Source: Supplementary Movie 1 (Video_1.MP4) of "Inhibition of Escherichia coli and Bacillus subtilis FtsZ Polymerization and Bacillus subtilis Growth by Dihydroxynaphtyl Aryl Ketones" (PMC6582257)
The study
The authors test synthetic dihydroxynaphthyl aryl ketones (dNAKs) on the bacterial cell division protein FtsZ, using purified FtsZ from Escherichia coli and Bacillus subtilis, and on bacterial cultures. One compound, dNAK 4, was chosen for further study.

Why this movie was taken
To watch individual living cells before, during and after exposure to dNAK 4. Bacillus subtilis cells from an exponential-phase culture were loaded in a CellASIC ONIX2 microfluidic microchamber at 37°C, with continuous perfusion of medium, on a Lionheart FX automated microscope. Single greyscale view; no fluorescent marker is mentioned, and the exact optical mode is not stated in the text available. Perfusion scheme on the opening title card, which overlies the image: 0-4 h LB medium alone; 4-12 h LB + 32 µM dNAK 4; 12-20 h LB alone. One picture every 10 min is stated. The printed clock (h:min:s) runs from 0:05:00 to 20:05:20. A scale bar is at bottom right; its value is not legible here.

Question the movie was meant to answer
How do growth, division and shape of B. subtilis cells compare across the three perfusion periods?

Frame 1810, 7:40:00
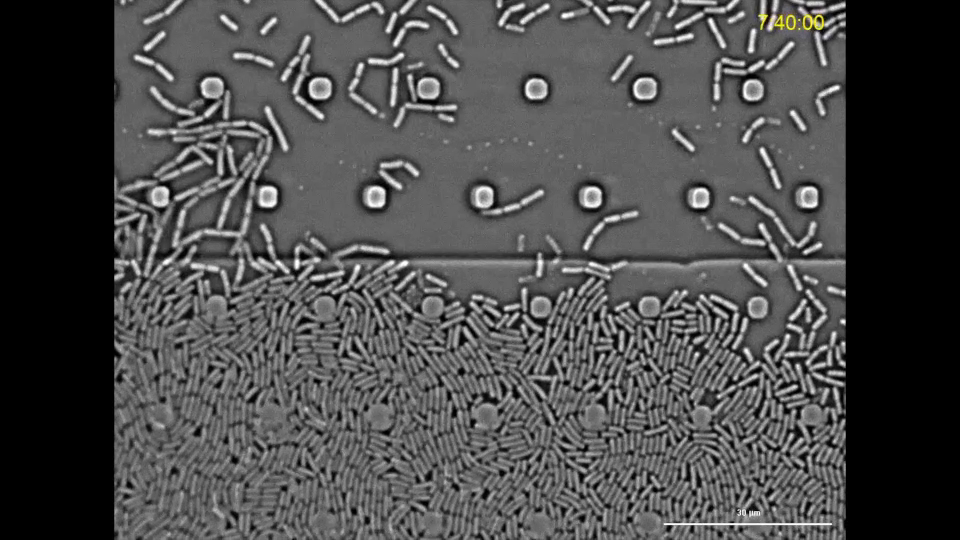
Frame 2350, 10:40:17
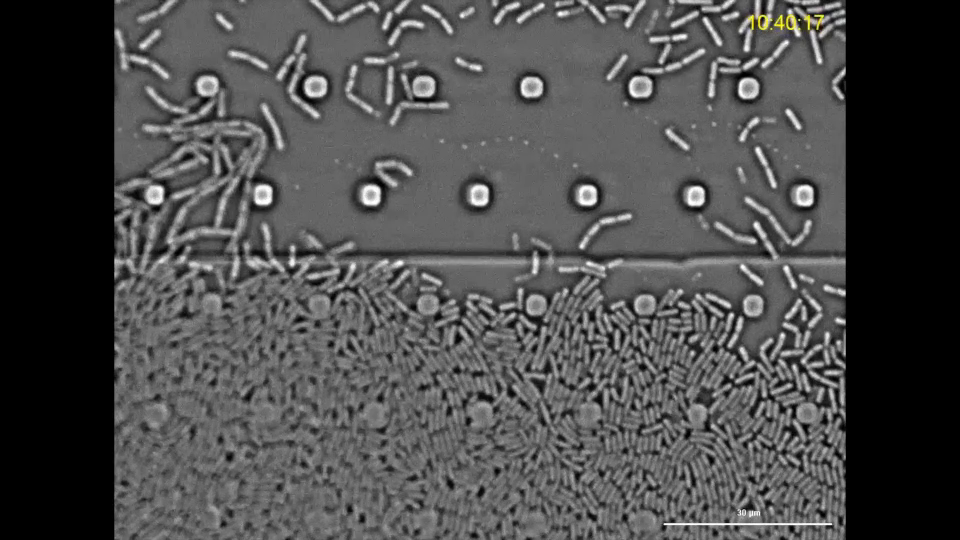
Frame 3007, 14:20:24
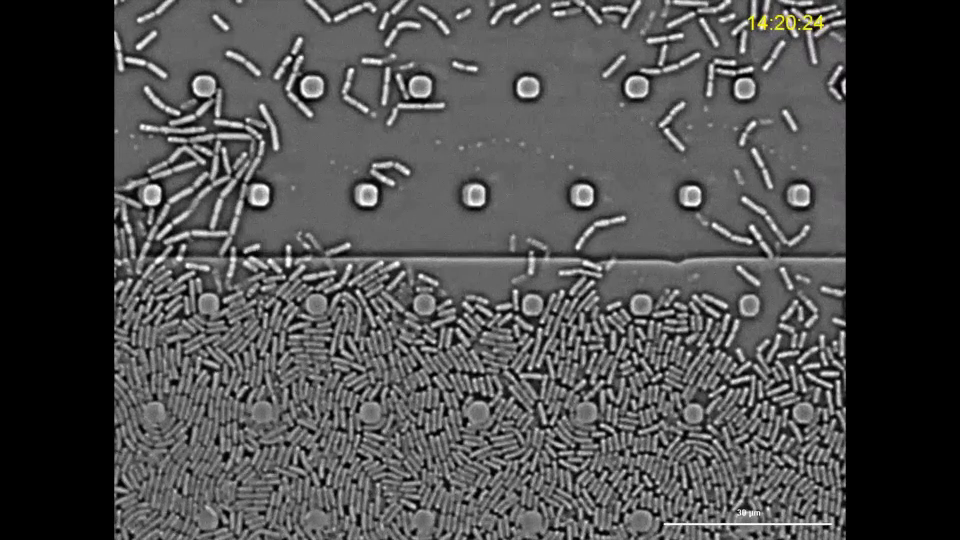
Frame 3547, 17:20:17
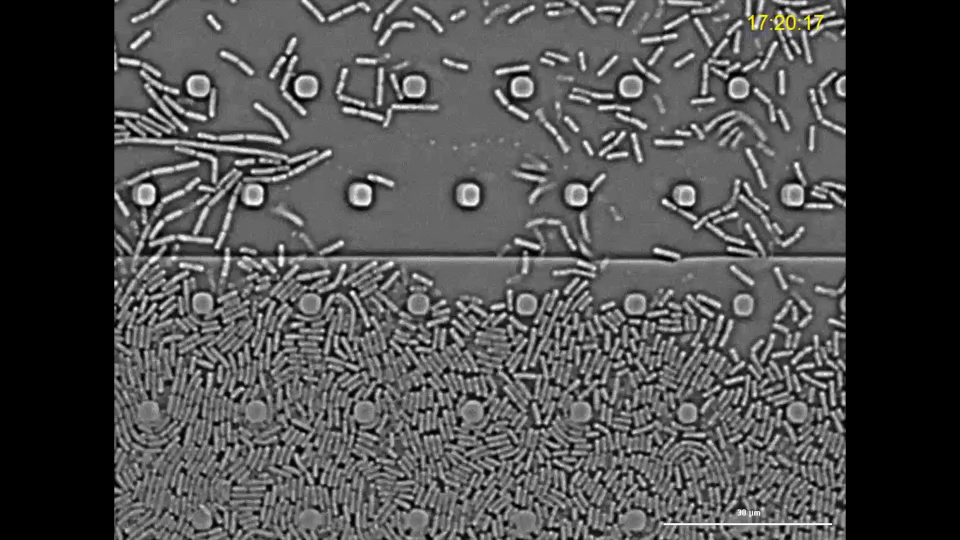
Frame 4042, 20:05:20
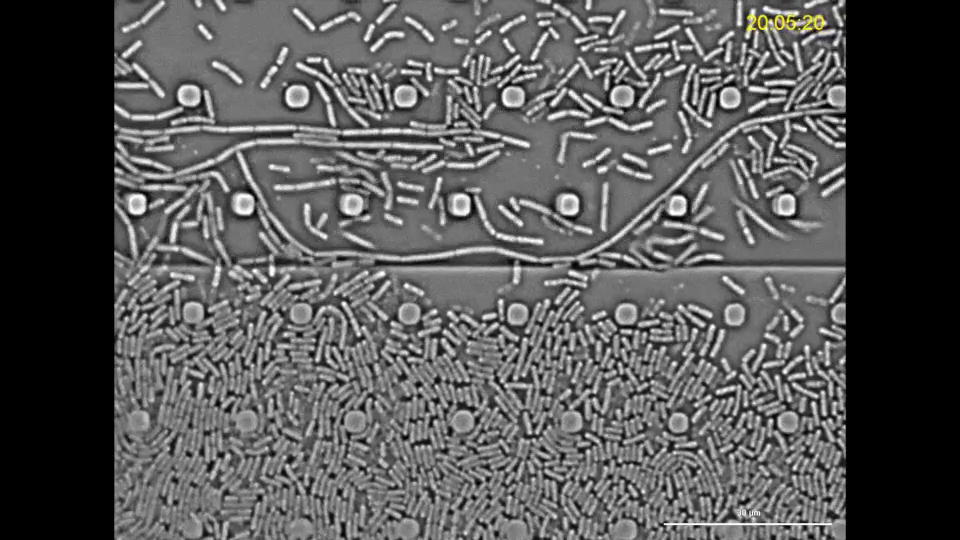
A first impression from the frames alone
Active chains pass beside cells that stay arrested: an internal control for the medium. Seen: from about 16:40 linked cells extend across the chamber. Rods held at the upper pillars, and the packed mass a few tens of µm away, do not visibly grow. Inference: if the chains lengthen locally, the returned LB supports growth in the upper region, so the persistent arrest of adjacent free rods is a property of those cells (death, damage, dormancy or retained compound), not poor medium. The note that washout may be slow then becomes a weaker explanation for cells beside the chains.

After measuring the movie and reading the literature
Growing bacterial chains pass neighbours that stay stopped
Hours after the drug is washed out, two of two measured Bacillus chains lengthen in view (doubling in 60 to 90 minutes) while 17 of 17 stuck rods still followed at that time do not grow; only a few of those stuck rods were seen growing earlier, and others had not grown even before the drug, so the drug cannot be blamed for all of them.

The question was whether chains crossing the chamber late in washout are growing beside cells that are not, and whether that makes them a control for the medium. What cannot be tested comes first: there is no viability stain, no second B. subtilis chamber, and the incoming chains were in drug or shelter out of view.

The chains grow in view, 2 of 2 tested. One uniform stretch aligns the marks along the longest chain at 1.15% per minute from 17:50 to 18:15 (doubling about 60 min; correlation 0.486, shuffled maximum 0.186). A second chain, with clear septa, gives 0.8% per minute. The same test on the packed mass gives zero on 6 of 6 lines. The stated refutation, chains merely fed in, fails, although feed from the left adds to the advance.

The followed rods are flat. Of 36 tracked from 12:00, 17 are still followed when the first chain is measured, and all 17 have length ratios of 0.87-1.05. Against this, one tangle rod reads 1.21 near 16:35, 19 rods were lost earlier, and the tracker loses moving growers: it registers growth in 5 of 14 rods in early LB (2:20-4:00) but in only 1 of 32 during regrowth. The claim is therefore about stuck rods in the upper channel only.

Their histories differ. Seven of 31 back-tracked rods had lengthened by at least 15% before or early in the drug, and none of the seven resumed while followed, though only three were followed into the chain-growth window. The clearest went from about 30 to 38 px between 4:00 and 6:30, then stayed there. In contrast, the V-shaped group at pillar (270,204) and a rod at pillar (106,97) kept their lengths through the first four hours of plain LB. Their later stillness says nothing about the compound.

The control also does not reach the packed mass. It lies across a wall or step line and was already slowing before the drug, so crowding or supply remains open.

Seen: growth and non-growth side by side in the upper channel. Inferred: bulk medium is not the reason those rods are still. Untested: death, dormancy or retained compound. The paper says some cells 'seemed to partially recover' without numbers, and its growth curves have no washout. Split recovery is known in E. coli (PMC5738893), and terminal arrest after division block is cited for B. subtilis (PMC5045927). This is a modest, measured case of a known kind, most useful as a caution to use only cells seen growing before the drug.

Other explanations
1. Chain advance is only feed or drag: excluded as sole cause; 3%. 2. Poor medium or slow washout explains the upper rods: disfavoured beside growing chains; 12%. It still fits the 2-5 h delay after 12:00 and the slow doubling. 3. Supply or crowding explains the packed mass: not excluded, about 50% that it contributes; the mass lies across a wall or step line and slowed before the drug, so the chains are no control for it. 4. All still rods were inactive before dNAK 4: excluded for the 7 of 31 that had lengthened, possible for others. 5. Survivor bias (rods that resumed growth were the ones lost): real concern, 19 of 36 lost before 17:50; their last ratios are flat except one (1.21), which argues against growth before loss but not after. 6. Growers sheltered upstream (about 25%), or resistant or contaminant (<10%): not testable. 7. Codec or segmentation artefact: disfavoured by shuffled nulls, the static-mass control and the LB positive control.

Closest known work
PMC6582257 (opened): same movie; partial recovery stated, not measured. PMC5738893 (opened passages; nearest independent result): E. coli in a microfluidic device before, during and after ampicillin; regrowing persisters and cells that stay non-growing after removal, some alive (VBNC). Same kind of split; differs in species and drug, and has stain and reporters. PMC5045927 (opened passages): FtsZ inhibitors on B. subtilis; cites Arjes et al. 2014 that division-blocked cells enter a terminal state without recovery on return to permissive conditions. Differs: that arrest follows several mass doublings; little lengthening is seen here. Arjes itself was not found. PMC10989873 (abstract only): chloramphenicol static or cidal in B. subtilis depending on stress response. Left as new: only the counts and rates for dNAK 4, and the pre-drug still rods in this movie.

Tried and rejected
Pairwise two-parameter stretch fits were unstable and replaced by a joint one-parameter fit with shuffled null. Tip advance alone rejected as a growth measure because feed adds to it. Image-patch persistence falls late because cells move and arrive, so it was not read as regrowth. My first draft listed rod (199,54) as static before the drug; tracking shows it lengthened by 18% first, so it was moved to the earlier-growing group. The first draft rested on one such rod; there are seven. The V group's loss near 16:40 is swinging and detachment, not regrowth. Sudden jumps in a check are merged outlines.

